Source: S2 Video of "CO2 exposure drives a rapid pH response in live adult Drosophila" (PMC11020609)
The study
The authors use a genetically encoded sensor to follow intracellular pH in living, intact adult Drosophila females given a short pulse of CO2, a common fly anaesthetic. They compare control flies with flies lacking the Imaginal disc growth factors (Idgfs, chitinase-like proteins).

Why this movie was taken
It is the example Idgf-null fly, also expressing the sensor tpHusion in all tissues from a tubulin promoter. The sensor is tethered to the plasma membrane and joins SEpHluorin (green, brighter at higher pH) to FusionRed (magenta, relatively insensitive to pH). A mid-stage egg chamber in the ovary is imaged by confocal microscope through the ventral abdominal cuticle of a fly glued to a glass-bottom dish. The white outline marks the main-body follicle cells in which each channel was measured. Single merged view; 100% CO2 is on from 1 to 2 min, then off; the movie has one frame per 15 s for 10 min. The clock is printed in the frames. Scale bar 50 µm.

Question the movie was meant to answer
Does the fluorescence of each part of the sensor in the follicle cells change over the recording, and if so, when and how?

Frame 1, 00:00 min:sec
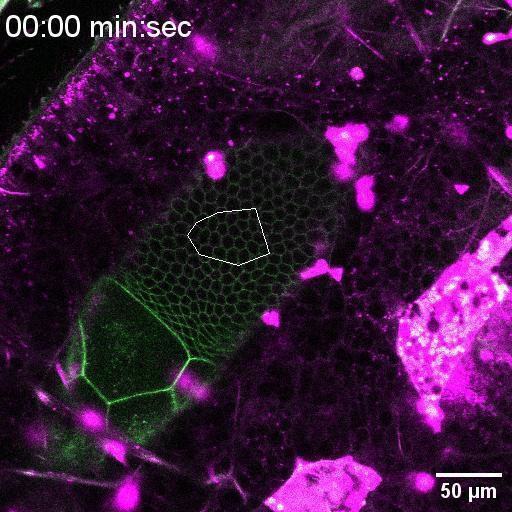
The system is a mid-stage egg chamber inside a living female. The germline, large nurse cells feeding an oocyte, is wrapped in a somatic follicle epithelium. Here the main-body follicle cells form a closely packed honeycomb, probably over the oocyte, with narrower, more crowded cells where they meet the big polygonal nurse cells at the other end. Around it lie very bright cells. The large hole-filled ones are probably fat body with lipid droplets; oenocytes are possible. The isolated ones may owe part of their red signal to dsRed, which this Idgf-null stock carries, so they report poorly on the sensor. Thin branching processes are probably tracheae.

Cells normally hold cytosolic pH near neutral through buffers and membrane acid-base transporters. CO2 delivered through the tracheae should cross membranes and hydrate to carbonic acid, releasing protons that dim SEpHluorin, which tpHusion holds on the cytosolic face of the membrane (PMC7021318); FusionRed should stay comparatively steady. The experiment probes whether cells lacking the secreted Idgfs handle this acid load, and its removal, differently.

This is the resting state, a minute before CO2. SEpHluorin outlines follicle and nurse cell membranes, consistent with a pH that leaves it fluorescent, though one merged frame gives no absolute pH. Nurse cell borders are brighter, but two apposed membranes, expression and depth could explain that as well as pH. Follicle FusionRed is faint, so its changes will be harder to judge than SEpHluorin's.

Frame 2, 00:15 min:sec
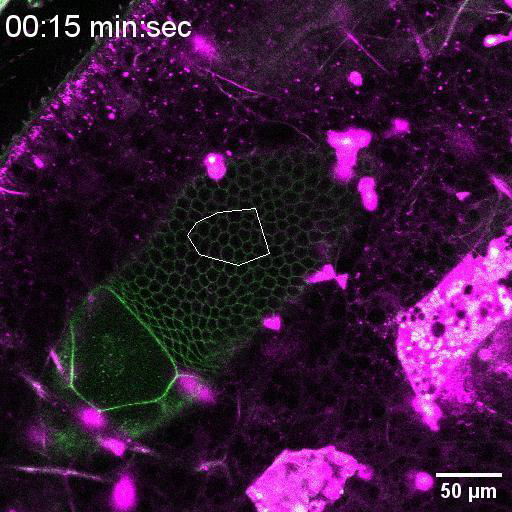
The follicle cells remain at their resting pH as far as the sensor shows: SEpHluorin still outlines the main-body honeycomb at about the same level, FusionRed there stays faint, and CO2 is 45 s away.

What changes is mechanical. The nurse cell end of the egg chamber shifts about 15 µm away from the oocyte end, sliding past the bright cells beside it, which barely move, while the fat body pieces shift in other directions, the smaller by a similar distance. Such uneven movement argues against simple stage drift. It fits an awake fly whose muscles are still active, probably the contractile sheaths around the ovary and ovarioles, the gut, or the abdominal wall; the frames cannot tell which.

The second nurse cell's borders largely drop out of view and more droplet-like holes appear in the fat body, best explained by tissue moving through the optical section. The fixed outline therefore samples slightly different follicle cells, so small intensity differences here should not be read as pH.

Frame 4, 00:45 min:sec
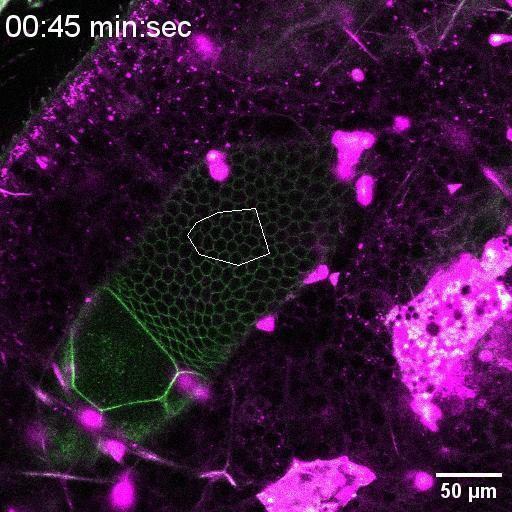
The follicle cells are still holding their resting pH as far as the sensor can tell. SEpHluorin outlines the main-body honeycomb at a similar level throughout, and FusionRed there stays faint. With CO2 still 15 s away, this steadiness is the baseline against which any acid-induced dimming must be judged.

The abdomen keeps moving around them. The large fat body lobe drifts several micrometres toward the egg chamber, while the other lobe slides away along its own path. The larger lobe's droplet-like holes keep their arrangement, so the tissue is probably being carried passively rather than contracting itself, with gut, ovarian or body-wall muscle as likely drivers.

The nurse cell beside the honeycomb barely shifts this time. Part of the second nurse cell's border comes back into view, and a branched, probably tracheal process becomes clearer. Both support the earlier reading that structures move in and out of the optical section, rather than losing or gaining sensor signal through pH.

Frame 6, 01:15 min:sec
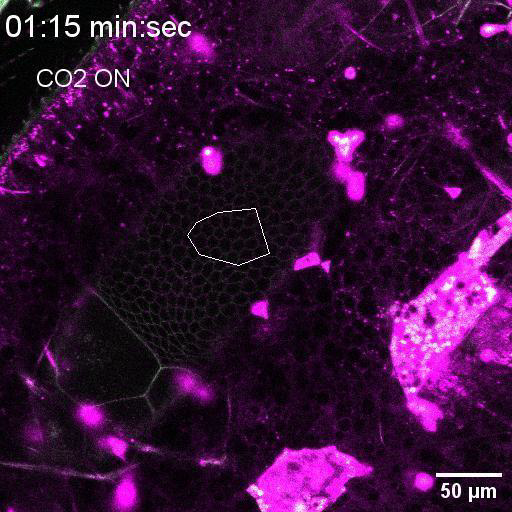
The egg chamber is acidifying: within 15 s of CO2 coming on, SEpHluorin halves in the outlined main-body follicle cells and falls by about 60% along nurse cell borders. At 01:00 the outlined cells were still within 4% of baseline, while the nurse cells were already about 15% down, perhaps because gas was arriving as that frame was scanned or because the section had shifted. The nurse cells' hazy interior fades too, so soma and germline respond together. CO2 has probably spread through the tracheae and into the cells, forming carbonic acid faster than buffers and acid-base transporters can neutralise its protons, which quench the SEpHluorin chromophore.

The honeycomb is still resolved, and outlined FusionRed falls by only about 5% while SEpHluorin halves, so sensor loss or defocus does not explain the drop well. The very bright surrounding cells are weaker evidence, because many are saturated and some may carry dsRed.

The nurse cell end also shifts about 10 µm and the large fat body lobe changes profile, so the abdomen has not yet become still. Without a control fly, none of this can be assigned to Idgf loss.

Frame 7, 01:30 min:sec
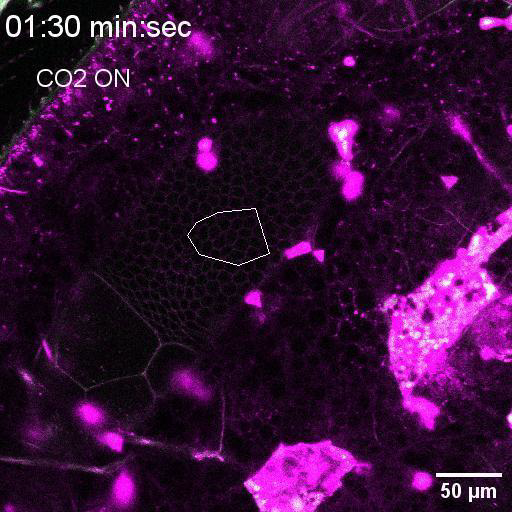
The egg chamber is still acid and acidifying a little further: SEpHluorin, already low at 01:15, falls again along the nurse cell borders and main-body follicle membranes, reaching about 40% of its starting level in the outlined cells before any background is removed. The step is smaller than the first collapse. CO2 inside the cells may be nearing equilibrium with the supplied gas, with buffers and acid extrusion slowing the fall, but SEpHluorin is also close to its detection floor, which would flatten any further drop.

The honeycomb remains traceable with a faint FusionRed tint, and FusionRed in the outlined cells barely changes in this step, so the membranes and their sensor are still there. This strengthens the case for proton quenching over sensor loss.

Half a minute of CO2 has not stilled the abdomen. The nurse cell end moves roughly 15 µm toward the oocyte end, while the fat body shifts only a few micrometres the same way. Visceral contraction or relaxing muscle could each do this. More of the second nurse cell's outline enters the section, yet it is dim too, so focus alone does not explain the loss.

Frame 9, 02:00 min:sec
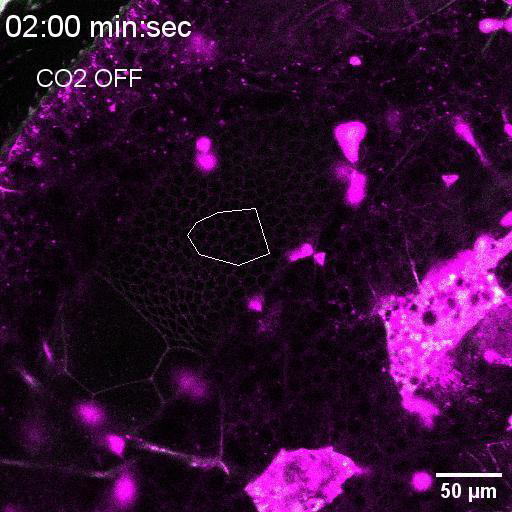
The abdomen is still acidifying as the pulse ends. In the outlined follicle cells, SEpHluorin stays very low or slips slightly further, leaving mostly a faint FusionRed honeycomb, so this tissue says little about further pH change. The fat body and neighbouring bright cells are more informative: their FusionRed stays strong while their SEpHluorin-rich patches shrink at 01:45 and again at 02:00. Repeated in separate structures, this fits protons still accumulating in cells whose stronger expression keeps SEpHluorin above the floor, though shifting focus may contribute. It weakens my earlier suggestion that CO2 was nearing equilibrium.

The 02:00 frame marks CO2 off, and no rebound is visible yet. Recovery requires CO2 to leave through the tracheae and protons to recombine with bicarbonate, so a lag is expected.

The nurse cells shift roughly 8 µm by 01:45, then hardly move by 02:00. Anaesthesia may be quieting the muscles, but one calm interval is weak evidence.

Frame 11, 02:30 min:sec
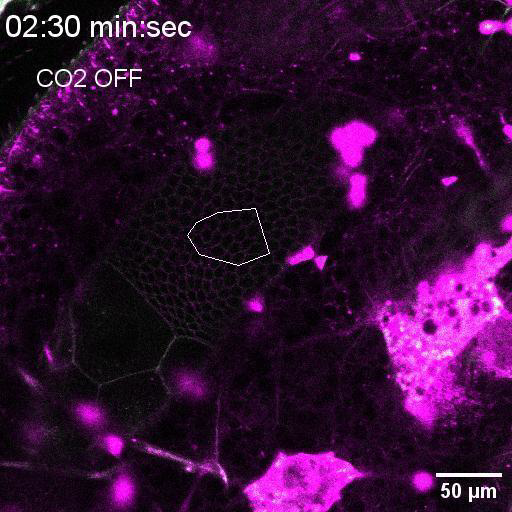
The egg chamber is starting to recover from the acid load. Through 02:15 its SEpHluorin stays at the low end-of-pulse level, but by 02:30 it rises by about a quarter in the outlined follicle cells and by about a third along the nurse cell borders, with the hazy interiors brightening too. CO2 is probably leaving through the tracheae, drawing protons back into combination with bicarbonate, perhaps helped by acid-exporting transporters. The lag fits the time needed for the gas to clear.

The rise is small and remains far below baseline. The nurse cell end moves about 10 µm toward the oocyte end at the same time, so focus could contribute there, but the main-body follicle cells move only a micrometre or so and brighten as well, which favours a real pH change. The fat body's SEpHluorin-rich patches do not rebound.

The egg chamber was nearly still from 01:45 to 02:15, which strengthens the case for muscle quieting under CO2. The new movement may mean visceral muscle is regaining activity. A bright cell group beside the follicle cells widens and loses its SEpHluorin-rich core from 02:15, and the fat body's edge blurs, so the section was already changing in depth.

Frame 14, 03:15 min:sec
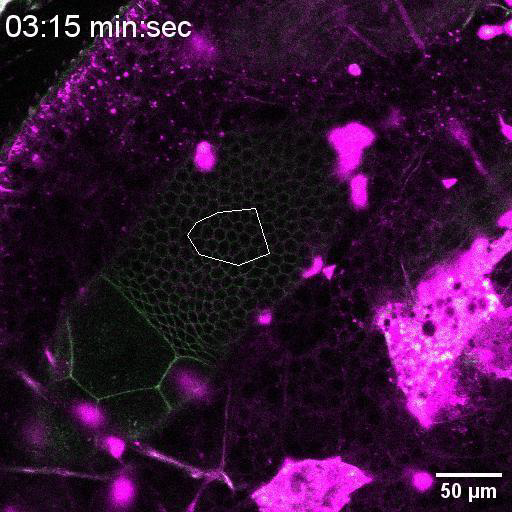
The egg chamber is now clearly clearing its acid load, and the main-body follicle cells lead. SEpHluorin rises by similar steps at 02:45, 03:00 and 03:15. By 03:15 the outlined cells have regained roughly 70% of what they lost, against about half in the crowded follicle cells and only about a third along nurse cell borders and in the nurse cell interior. The nurse cell borders still look brighter, but only because they started brighter. CO2 is probably still venting through the tracheae, pulling bicarbonate and protons back into CO2 and water, while membrane transporters may export remaining acid. Thin, well-aerated follicle cells could clear CO2 sooner than the large germline cells beneath, or export acid faster; the frames cannot separate these. Follicle FusionRed changes by only a few percent.

The nurse cell end slides back about 15 µm away from the oocyte end, slowing after the first step, while the large fat body lobe hardly moves. The rise continues despite this reversal and spans germline and soma, so the focus concern weakens, although the section is not identical. The fat body's SEpHluorin strengthens only slightly.

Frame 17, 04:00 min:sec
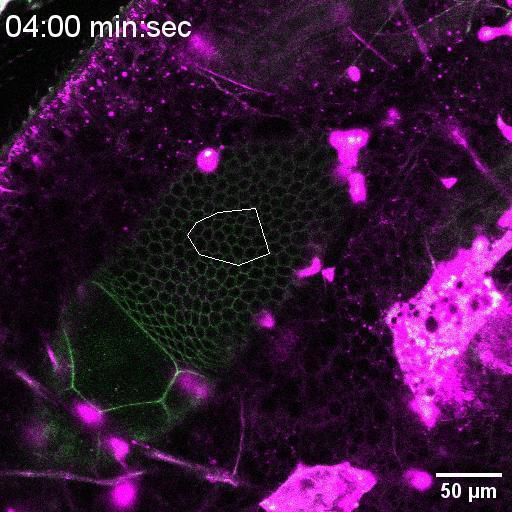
The follicle cells have nearly shed their acid load two minutes after CO2 went off, while the germline lags. SEpHluorin in the outlined main-body cells regains about 90% of its loss by 03:45 and roughly its starting level at 04:00. The crowded follicle cells reach about three quarters, and the nurse cell borders and hazy interior only about 60%. Residual CO2 is probably still leaving, with buffering and membrane acid extrusion finishing the job; the frames cannot separate these contributions. The gap between neighbouring cells suggests that gas supply to the whole abdomen is not the only limit. Cell size, buffering or transporters may also matter.

The nurse cell rise is steady at each step, including 03:30, when the egg chamber is nearly still. By 04:00 the nurse cell end has slid about 10 µm farther from the oocyte end, and more honeycomb and additional thin processes come into view, so a changing section may exaggerate the last part of the follicle recovery. Follicle FusionRed rises by only a few percent over the same period.

The fat body lobe's edge is reshaped and its SEpHluorin strengthens modestly, consistent with recovery there too. The renewed motion suggests muscle activity is returning, though passive relaxation remains possible.

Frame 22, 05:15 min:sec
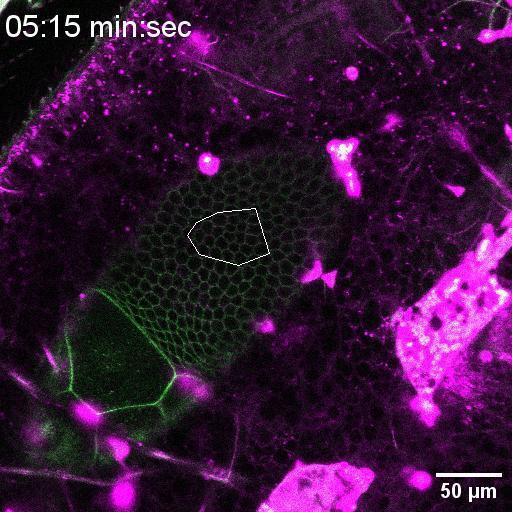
Recovery from the acid load now continues mainly in the germline. SEpHluorin climbs steadily along the nurse cell borders, from roughly 60% of the loss regained at 04:00 to about 90% by 05:15, and in the hazy interior from just over half to three quarters. The crowded follicle cells gain as well. The outlined main-body cells sit slightly below their 04:00 level, at about 85–90%, so that frame probably caught a favourable section. A slowing rise is expected once most CO2 has vented, leaving buffering and membrane acid extrusion to remove what remains; the nurse cells seem to take longer over it.

The fat body gives further support. Its SEpHluorin-rich patches spread through more of the large lobe, and similar patches strengthen in the bright cell cluster beside the follicle cells. The main droplet-like holes keep their arrangement, so pH recovery explains the lobe's gain better than a changed section does, although its upper edge and the cell cluster are reshaped.

The egg chamber now shifts less than 10 µm back and forth. The steady nurse cell gain despite this makes focus a less likely cause of the earlier recovery too. The frames cannot show whether the fly is awake.

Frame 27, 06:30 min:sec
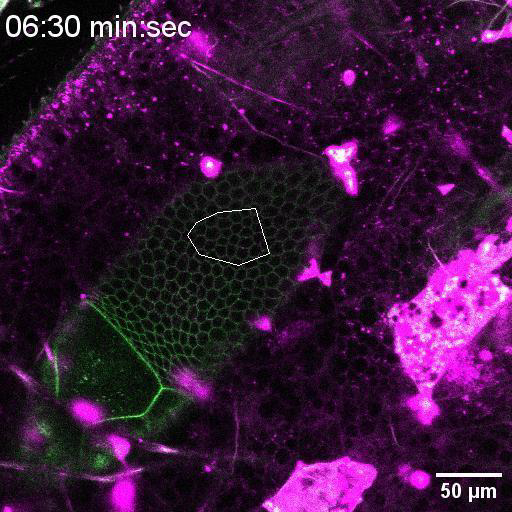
The egg chamber has cleared most of its removable acid load, with the nurse cells still catching up. SEpHluorin in their hazy interior climbs further, from about three quarters to about 90% of what was lost, and their borders and the crowded follicle cells reach nearly their starting level. The outlined main-body cells vary around theirs, with FusionRed close to its starting value. This slowing fits a small remaining proton excess being buffered and exported after most CO2 has left.

Movement is now just as obvious. The fat body lobe switches repeatedly between two profiles, its tip exposing extra droplet-like holes at 05:30, 06:00 and 06:30 but fewer at 05:45 and 06:15. The nurse cell end also shifts back and forth, then slides nearly 20 µm farther from the oocyte end after 06:00. Such reversals favour renewed muscle contraction over passive relaxation, though not necessarily waking. They also mean that some of the fat body's earlier SEpHluorin gain, particularly near its edges, could reflect a changing section.

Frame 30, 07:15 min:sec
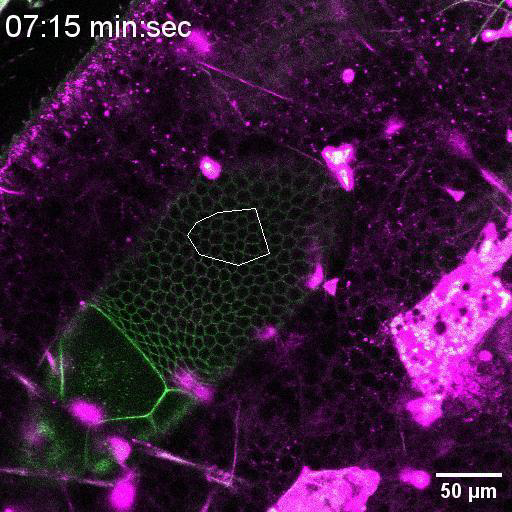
The egg chamber finishes its visible recovery, five minutes after CO2 went off. SEpHluorin in the hazy nurse cell interior, the slowest compartment, reaches its starting level at 07:00–07:15, and the nurse cell borders and crowded follicle cells are there too. The outlined main-body honeycomb gains little more and is also at its starting level, with FusionRed matching its own. The sensor therefore gives no sign of a remaining acid load, although without calibration a small pH offset could be missed. Proton production and removal are probably again close to balance.

The fat body lobe also keeps its SEpHluorin-rich patches across the body of the tissue while its profile changes less than before. That supports real recovery there, beyond what shifting edges could produce.

Muscle activity probably continues: the nurse cell end moves about 10 µm toward the oocyte end by 06:45, mostly returns by 07:00, then barely shifts. A border between smaller nurse cells becomes clearer and the honeycomb's far edge fades, both consistent with a changed section.

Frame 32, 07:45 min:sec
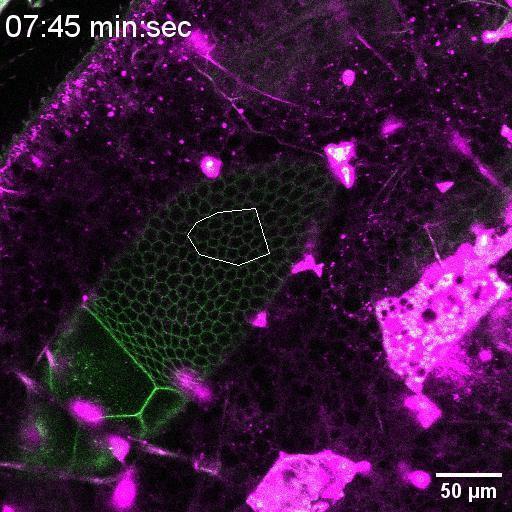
The egg chamber's acid-base state looks settled. SEpHluorin along the nurse cell borders and crowded follicle cells stays near its 07:15 level, and the outlined honeycomb, with FusionRed still faint, shows no rise beyond what a changing section could give. The fat body lobe also keeps its SEpHluorin-rich patches. The lack of a second fall suggests that acid removal now matches ordinary production.

The main change is another contraction-like movement. The nurse cell end shifts about 5 µm toward the oocyte end by 07:30, then about 10 µm back and sideways by 07:45. In that second step both fat body lobes also swing toward the egg chamber, by roughly 10–20 µm, so a broader pull from the gut or abdominal wall is more likely than contraction of this ovariole's sheath alone. The honeycomb's far edge reappears, a probable tracheal branch becomes continuous and one nurse cell border fades, which supports my reading that the earlier edge loss came from the section, not pH.

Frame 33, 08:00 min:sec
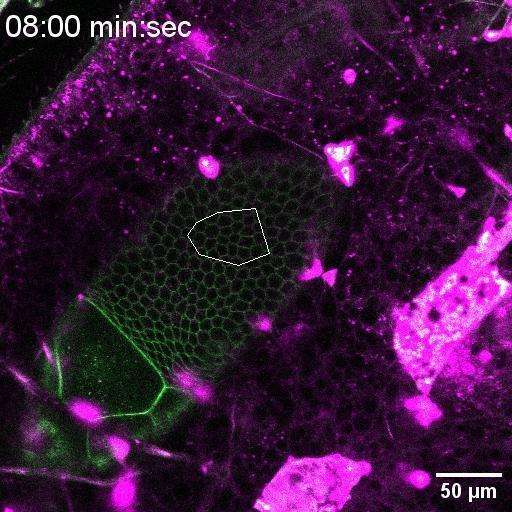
The egg chamber's acid-base state still looks settled six minutes after CO2 went off. SEpHluorin along the nurse cell borders stays near its 07:45 level, and the crowded follicle cells and outlined honeycomb show no rise, with FusionRed still faint. The honeycomb looks slightly dimmer toward its far edge, but a second acidification should also dim the nurse cells, so a changed section explains this better.

The movement of 07:45 partly reverses. Both fat body lobes draw back from the egg chamber. The large lobe's near edge retreats about 15 µm and loses its cluster of droplet-like holes, yet its largest central hole shifts only a few micrometres, so much of the edge change is probably tissue leaving the section. Its SEpHluorin-rich patches persist. The large nurse cell's borders shift about 5–10 µm, one flank coming into view while its small neighbour's outline fades. This reversal fits a contraction followed by relaxation in the gut or abdominal wall.

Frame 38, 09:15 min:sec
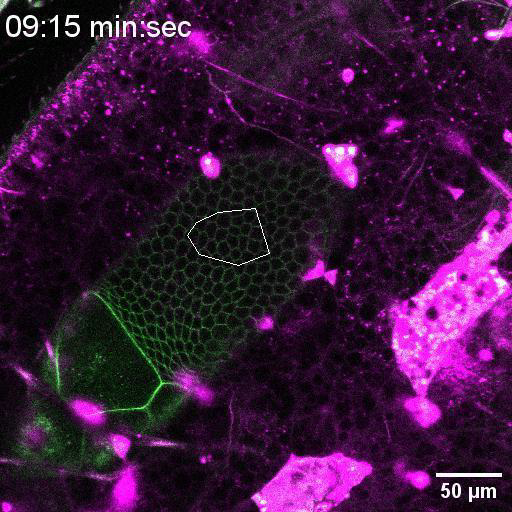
The egg chamber still holds a settled acid-base state more than seven minutes after CO2 went off. SEpHluorin shows no sustained rise or fall along the nurse cell borders, in the crowded follicle cells or in the outlined honeycomb, where FusionRed remains faint. The honeycomb's far edge, dimmer at 08:00, is easier to trace by 09:15 without a matching nurse cell gain, which supports a changed section rather than a pH shift. Acid production and removal therefore probably still balance.

The abdomen keeps moving in small, reversing steps. The large fat body lobe's near corner pushes out and exposes more droplet-like holes at 08:15 and again, more strongly, at 09:00, drawing back each time. Its SEpHluorin-rich patches persist throughout. The large nurse cell's borders shift back and forth by roughly 5–7 µm, and a small neighbour's outline becomes clearer. This repetition fits recurring gut, ovarian or body-wall contractions, and such muscle activity need not mean that the fly is awake.

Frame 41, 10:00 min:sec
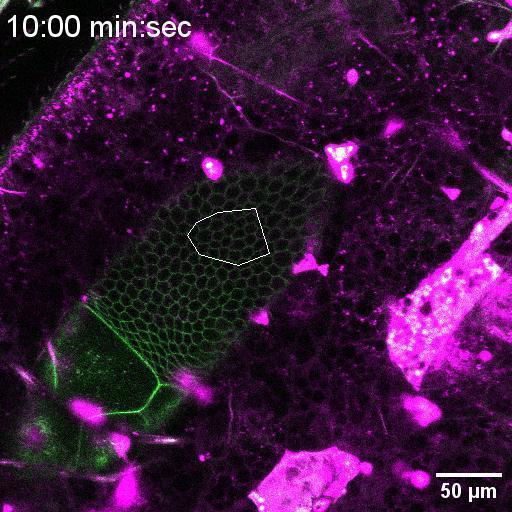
The egg chamber ends the recording in the same settled acid-base state, eight minutes after CO2 went off. SEpHluorin along the nurse cell borders, crowded follicle cells and outlined honeycomb shows no sustained change, and follicle FusionRed stays faint. The border below the large nurse cell's outer flank drops out by 10:00 while the flank itself and its border with the follicle cells stay bright, so a changed section explains this better than acid.

Muscle activity probably continues. After near stillness to 09:30, the nurse cells shift about 5 µm toward the oocyte end by 09:45, then about 10 µm back. The large fat body lobe exposes more droplet-like holes at its near corner at 09:45 and loses most by 10:00, as in earlier cycles.

Overall, outlined follicle SEpHluorin fell to about a third of its starting level in CO2, lagged, recovered mostly between 02:30 and 04:00, and ends within about 5% of where it began. FusionRed there dipped by only about 10%. That supports reversible acidification with recovery close to the resting level. The nurse cells took until about 07:00. Any role for Idgfs cannot be read from this one fly.

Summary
A living female's mid-stage egg chamber, with germline nurse cells and a surrounding follicle epithelium, took up and then cleared an acid load. Known chemistry explains the cycle: CO2 enters cells and forms carbonic acid, whose protons quench SEpHluorin. When the gas leaves, protons recombine with bicarbonate, and membrane transporters may export the rest; in isolated follicles, blocking Na+/H+ exchangers or V-ATPases slightly acidifies the epithelium (PMC6588877).

From 00:00 to 00:45 follicle and nurse cell membranes held a steady SEpHluorin signal. It collapsed in both by 01:15, within 15 s of CO2 onset, fell further by 01:30 and was lowest at 02:00. Recovery began at 02:30. Main-body follicle cells led, regaining about 70% of their loss by 03:15 and about 90% by 03:45–04:00. Nurse cells had regained only about a third and 60% at 03:15 and 04:00, and reached their starting level at about 07:00. Nothing changed lastingly after that, so acid production and removal probably balanced. The fat body's SEpHluorin-rich patches also shrank in CO2 and later spread again.

Tissues moved throughout, except for near stillness of the egg chamber around 01:45–02:15. Later reversing movements suggest muscle contractions, though not necessarily waking.

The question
Both parts of the sensor can be followed in the outlined cells. SEpHluorin was steady to 01:00, halved by 01:15, fell to about 40% at 01:30 and about 35% at 02:00 (without background subtraction), and stayed there to 02:15. It rose from 02:30, was about 90% recovered by 03:45–04:00, wavered slightly below baseline to 05:15, and ended within about 5% of its starting level. FusionRed dipped by only about 10%, lowest at 02:00, and returned. This dip may reflect mild sensitivity, tissue movement or colour mixing in the compressed merge. The outline samples different cells as tissue moves, and without calibration the change cannot be turned into pH units.

Three control flies and two further Idgf-null flies from the same study also dim in CO2 and recover, so acidification does not need Idgf loss. By rough measurement their follicle cells had regained about 40–70% (controls) and 45–50% (nulls) by 04:00. This fly is faster than all five, and the two genotypes overlap, so it cannot by itself show an effect of Idgf loss.

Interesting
1. Follicle cells recover before the nurse cells they cover, half-way at about 03:00 against about 03:40. Smaller follicle cells may vent CO2 sooner, or export acid faster, than the large germline cells. Soma and germline are linked by gap junctions (PMC2631599), so the lag suggests that any proton sharing is too slow to equalise them. A nonlinear sensor or different resting pH could mimic it. A smaller lag appears in two other null flies and one control, so it is probably not specific to Idgf loss. Confidence is moderate; calibrated ratios and blocking acid exporters would test it.

2. Follicle cells crowded against the nurse cells carry more SEpHluorin than main-body cells before and after CO2. Higher resting pH is one reading, but in isolated stage 9–12 follicles the centripetal cells are more acidic than posterior ones (PMC6588877), so membrane packing, depth or underlying nurse cell signal is more likely. Confidence is low; calibrated ratios with z-stacks would test it.

3. Fat body SEpHluorin fell gradually until about 02:15 and was only half recovered at 04:00, while the egg chamber collapsed by 01:15. Stronger buffering or slower gas exchange could cause this, as could movement. FusionRed is saturated there and may include dsRed carried by this stock, so no ratio is possible. Confidence is low; faster volumetric imaging at lower gain would help.

4. The egg chamber kept moving at 01:15–01:30, went quiet near the pulse's end, then moved again from 02:30. CO2 or acid may quiet visceral or body-wall muscle with a delay. Confidence is low from one fly; muscle calcium imaging and nitrogen controls, to separate hypoxia from CO2, would test it.

